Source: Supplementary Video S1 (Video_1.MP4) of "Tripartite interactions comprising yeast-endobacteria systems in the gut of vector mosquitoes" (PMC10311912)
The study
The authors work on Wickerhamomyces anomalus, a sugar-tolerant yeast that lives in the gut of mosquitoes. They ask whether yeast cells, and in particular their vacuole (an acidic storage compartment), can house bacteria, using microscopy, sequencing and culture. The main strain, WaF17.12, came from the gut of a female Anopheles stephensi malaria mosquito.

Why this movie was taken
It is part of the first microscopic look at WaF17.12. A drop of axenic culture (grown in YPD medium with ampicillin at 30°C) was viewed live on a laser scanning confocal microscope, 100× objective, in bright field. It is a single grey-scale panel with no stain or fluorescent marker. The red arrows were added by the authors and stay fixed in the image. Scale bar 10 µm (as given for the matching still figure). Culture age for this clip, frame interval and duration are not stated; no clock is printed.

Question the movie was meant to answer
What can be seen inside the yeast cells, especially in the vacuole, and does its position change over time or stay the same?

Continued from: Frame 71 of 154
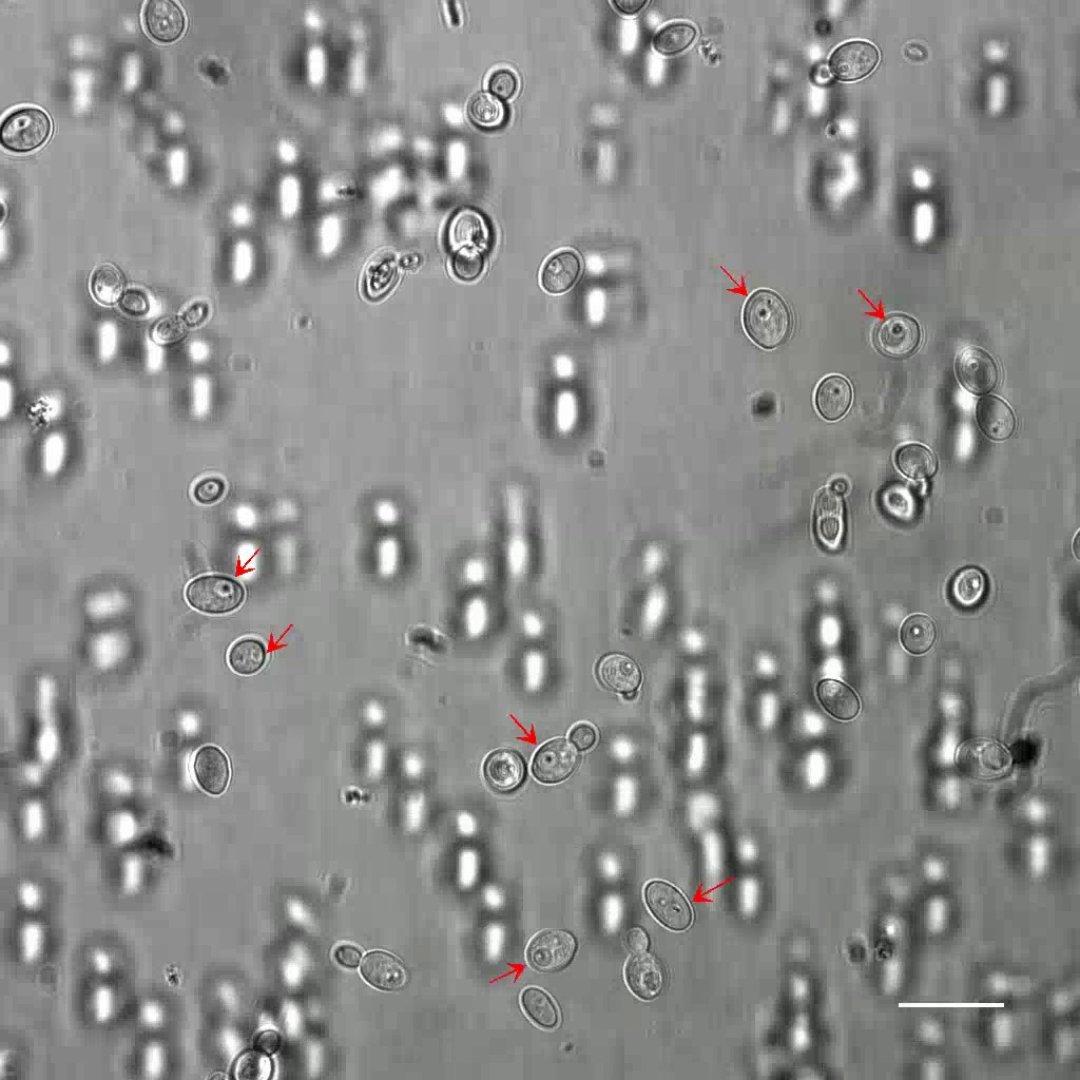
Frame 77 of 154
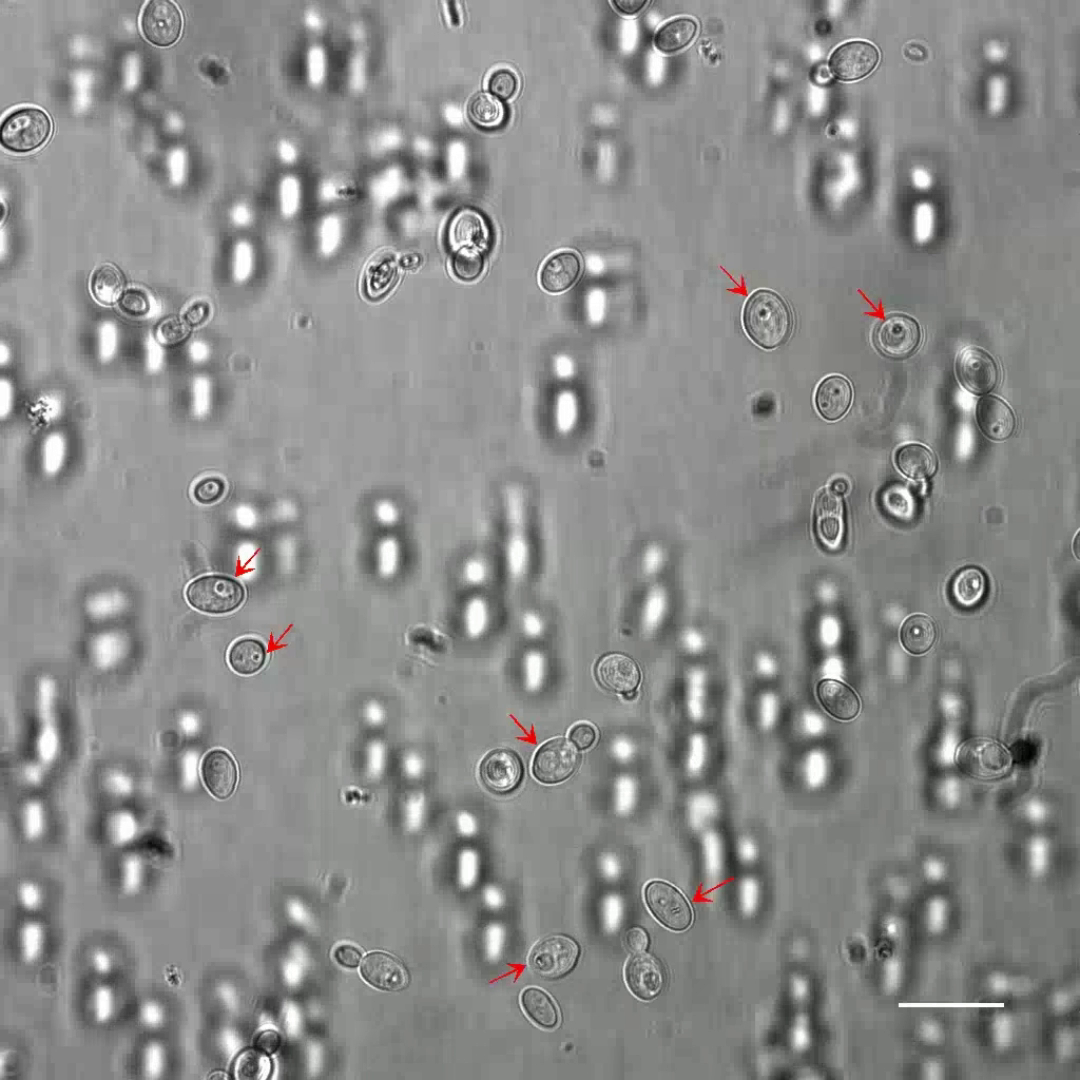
The inclusions again change depth inside yeasts that keep their place, repeating frame 25 exactly 52 frames later, so this adds no independent sighting. The central mother's dark body disappears into mottled cytoplasm while its wall and bud stay crisp, the left oval's dark spot becomes a pale-centred ring in the same clear space, and the small round arrowed cell shows a dark-centred body near its wall.

Two unarrowed cells add details not noted before. In the cell with the tiny bud near the centre, the bright body fades but the rounded outline around it remains. The body has therefore probably moved out of focus within a persisting vacuole, although a slight shift of the whole cell could contribute. The small oval below the upper-right arrowed pair now shows two separate dark spots where one was clear, so a yeast can hold more than one such body. Both bacteria and storage granules can occur in numbers, so their identity remains open.

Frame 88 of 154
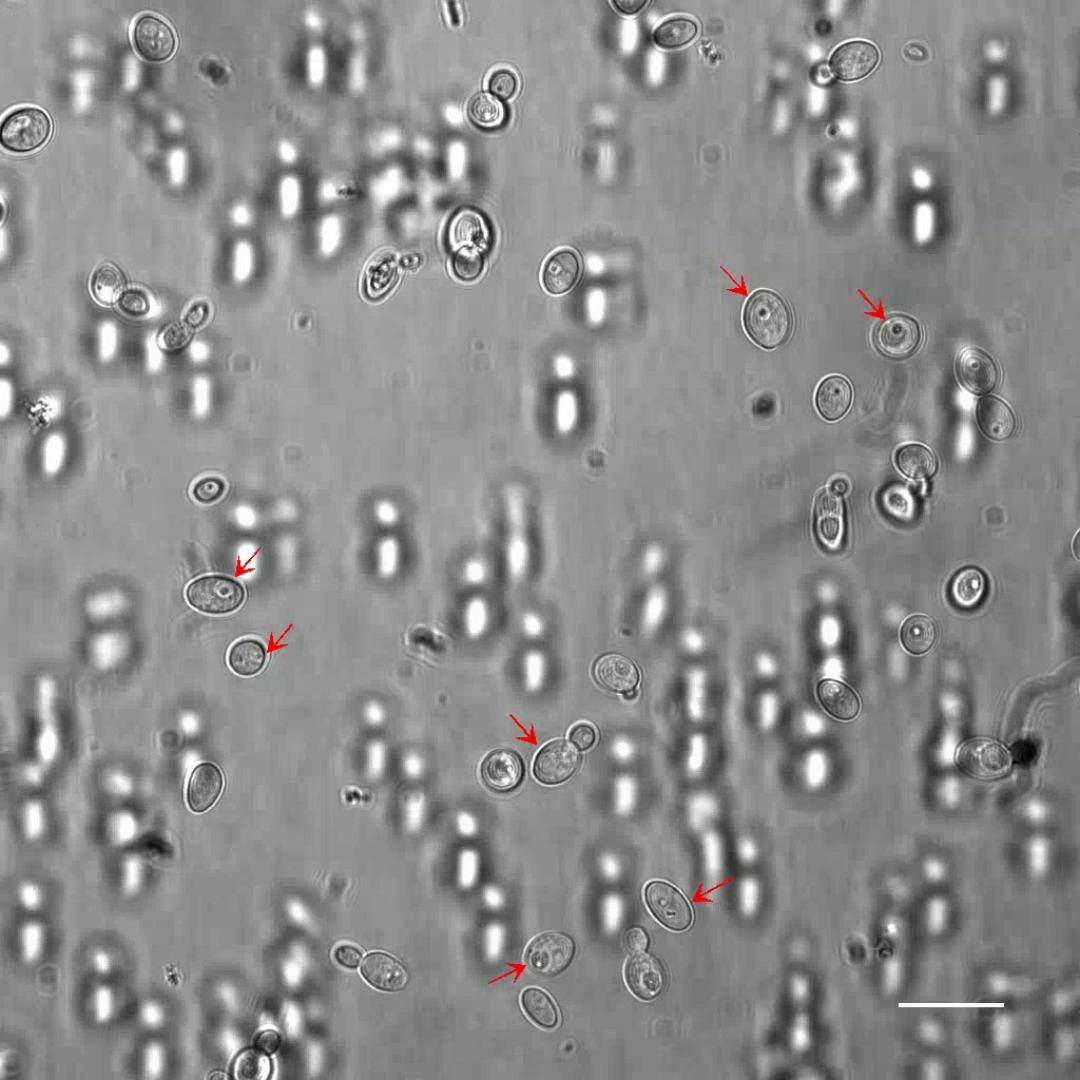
The loose bodies again wander inside stationary yeasts, in two joint steps that match those described at frames 31 and 37, so this is still replay. The central mother shows a faint ring and then only mottled cytoplasm, the left oval's body ends about 0.6 µm away within its clear space, and the lower-right oval ends with a short dark bar with darker ends.

In the small oval below the upper-right arrowed pair, a detail not noted before, only one of the two dark spots remains distinct although the wall stays sharp. The other probably left the focal plane, while the one that stays has kept its place.

Two unarrowed ovals, near the left edge and at the upper left, move about 2 µm in much the same direction and turn markedly. If this were purely thermal, a cell that size would need roughly several to tens of seconds, but their shared direction points to some flow, so the time could be shorter. Either way buds would not visibly grow. The upper-right main bodies move less than 0.1 µm in the same images in which other bodies cross half a micrometre, so they are probably constrained. Bacteria and granules remain unresolved.

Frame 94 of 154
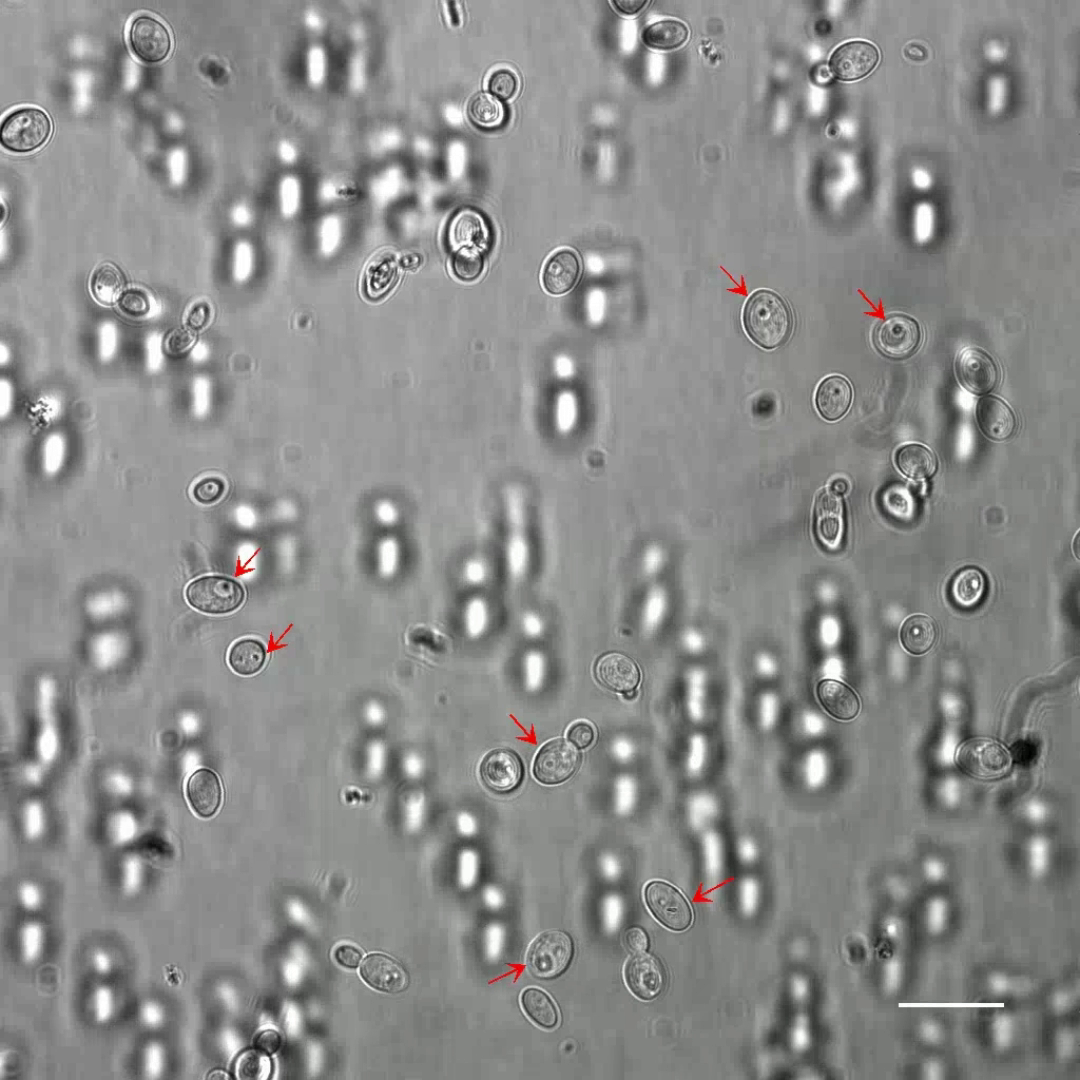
The inclusions take another joint step inside yeasts that hold their place, and it matches the step described at frame 43, so this is still replay. In the left oval the ring-like body becomes a compact dark spot roughly 0.4 µm nearer the wall but still within the clear space, as expected of a particle confined by the vacuolar membrane. The lower-right oval's short dark bar moves about 0.4 µm with almost the same length and angle, as one short rod or two granules held together would.

In the small round arrowed cell, the dark body on the arrowed side comes into focus about 0.5 µm in from its last place beside the wall, so it moved sideways as well as in depth; the mark across from it does not move. In the central mother, a small ring reappears, and the attached bud also shows a clearer ring-like inclusion. The bud has shifted slightly, however, so this is not evidence that a body passed from mother to bud. Bacteria and granules remain unresolved.

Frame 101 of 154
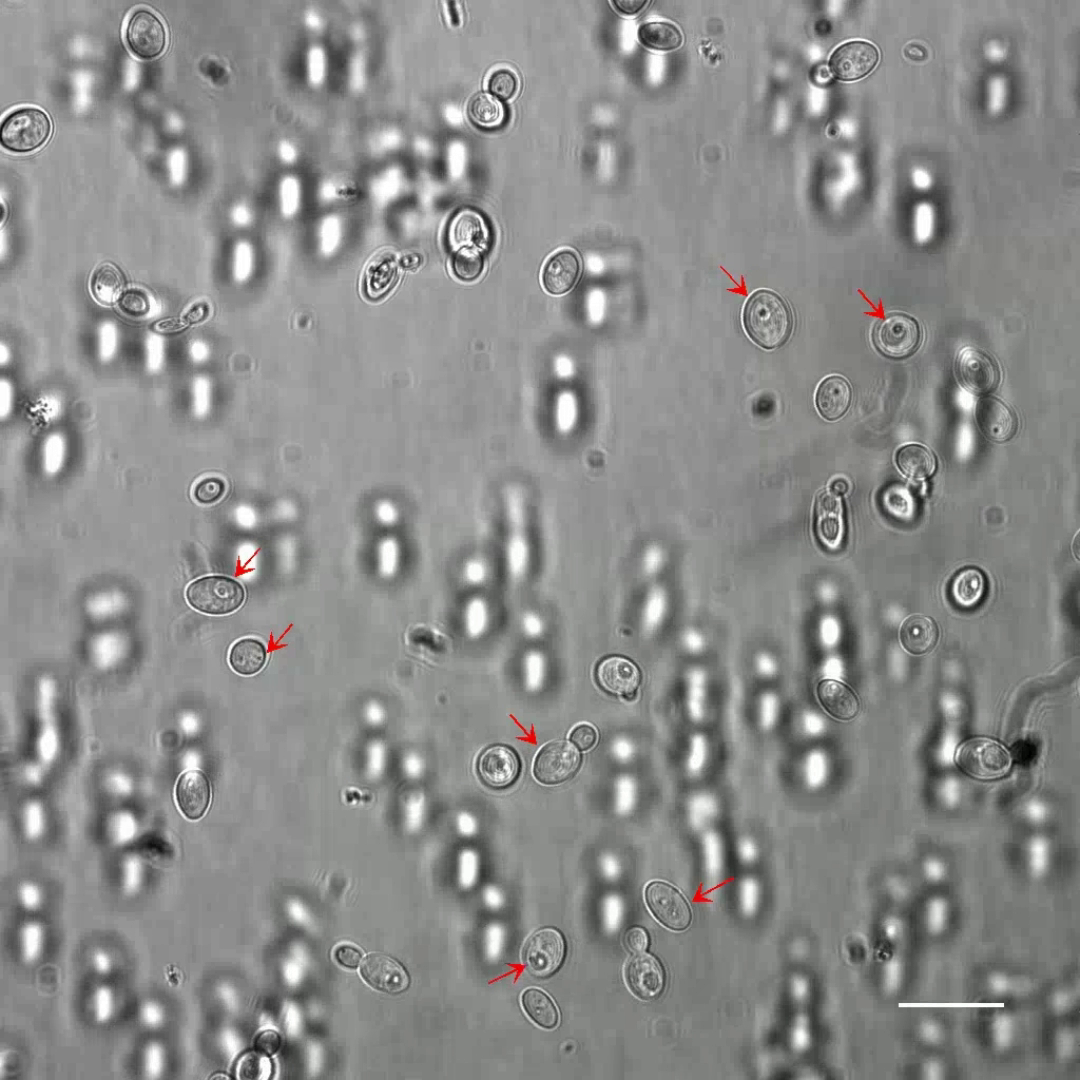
The yeasts hold one pose and then change together at the last frame, repeating frame 49 exactly 52 frames later, so this is still replay. In the left oval, the dark spot becomes a pale-centred ring displaced about 0.6 µm toward the cell's middle within the clear space, as expected of a body wandering sideways and in depth in vacuolar sap. The lower-right oval swaps its dark bar for small faint marks. In the small round arrowed cell the mobile body returns to the wall, small and dim, while the fixed mark across from it stays. In the budding cell near the centre, a bright body appears in its rounded compartment, but the wall also darkens, so the whole cell probably moved in depth.

One detail not noted before is an attached pair at the upper left, in which the lower partner changes from a rounded oval to a thin spindle. Growth cannot narrow a walled cell this way. It probably rolled to show its edge, and may be a flattened, perhaps collapsed cell. Bacteria and granules remain unresolved.

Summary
*W. anomalus* cells carry small dense bodies, about 1 µm or less, some of them in rounded clear spaces that are probably vacuoles. The movie consists of nine still images, each held for about six frames (frames 1-52), then replayed from frames 53 and 104 to the end, so only frames 1-52 are independent evidence. Across them, many bodies shift while the walls around them hold their place. The left oval's body wanders 0.1-0.7 µm per step within one clear space, alternating between dark spot and pale-centred ring (frames 1, 7, 25, 43, 49). The central mother's body moves 0.7 µm toward the middle (7), then 0.4 µm twice (13, 19), vanishes (25) and returns as faint rings (31, 43). The lower-right oval holds a mobile body that is often a short bar, about 0.7-0.9 µm long (7, 13, 37, 43). These changes fit particles jostled thermally in watery sap and drifting through the focal plane. The main bodies in the two upper-right arrowed cells move less than 0.1 µm. Loose yeasts jostle and roll and also share a net drift of about 2.5-4 µm, so some flow is likely. No bud visibly grows, so the span is probably short.

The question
The movie answers partly. It shows clearly that several yeasts contain compact bodies and that the position of some changes: compare frames 1, 7, 13, 25, 43 and 49, especially in the left oval and central mother. Others, in the two upper-right arrowed cells, stay fixed (1, 25, 51). The movie supports a vacuolar location for the mobile ones, because they move within bounded clear spaces, but no membrane marker confirms it. It does not show what the bodies are. In *Candida*, dots whose movement was restricted to the vacuole were identified as bacteria only with further tests such as immunofluorescence and PCR (PMC7350375). The recurring bar is suggestive of a short rod, yet two granules held together could look the same, and thermal motion can explain every displacement inside attached cells. With no stated interval between images, speed and swimming cannot be judged. Bacteria, polyphosphate granules and autophagic bodies all remain possible.

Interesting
1. Mobile and fixed inclusions occur in the same cell. The upper-right oval keeps one immobile dark body while a tiny second dot comes and goes (19, 43); the small round cell has a mobile body and a mark that never moves (1-51); the lower-right oval has a mobile bar and a fixed bright spot. Differences between cells therefore cannot be the whole reason; the fixed ones may be tethered, tightly enclosed, or a different structure, such as a lipid droplet or nucleolus. I am confident of the difference but not its cause. Fast particle tracking with vacuolar-membrane, lipid and DNA dyes would test it.

2. Inclusions occur beyond the arrowed cells, sometimes two per cell (small oval below the upper-right pair, 1 and 25), and one bud shows a ring-like inclusion (43). They may be common and multiply or pass to daughters; I am moderately sure they are common and have no evidence of multiplication or inheritance. Long time-lapse of labelled, budding cells, with bacterial 16S rRNA FISH and polyphosphate staining, would test this.

3. One attached cell at the upper left turns from oval (1, 25) to thin spindle (49). It probably rolled edge-on, revealing a flattened, perhaps collapsed cell; I am fairly sure of rolling but not of its condition. A viability dye and z-stacks would show whether it is dead, and whether inclusion-bearing cells collapse more often.

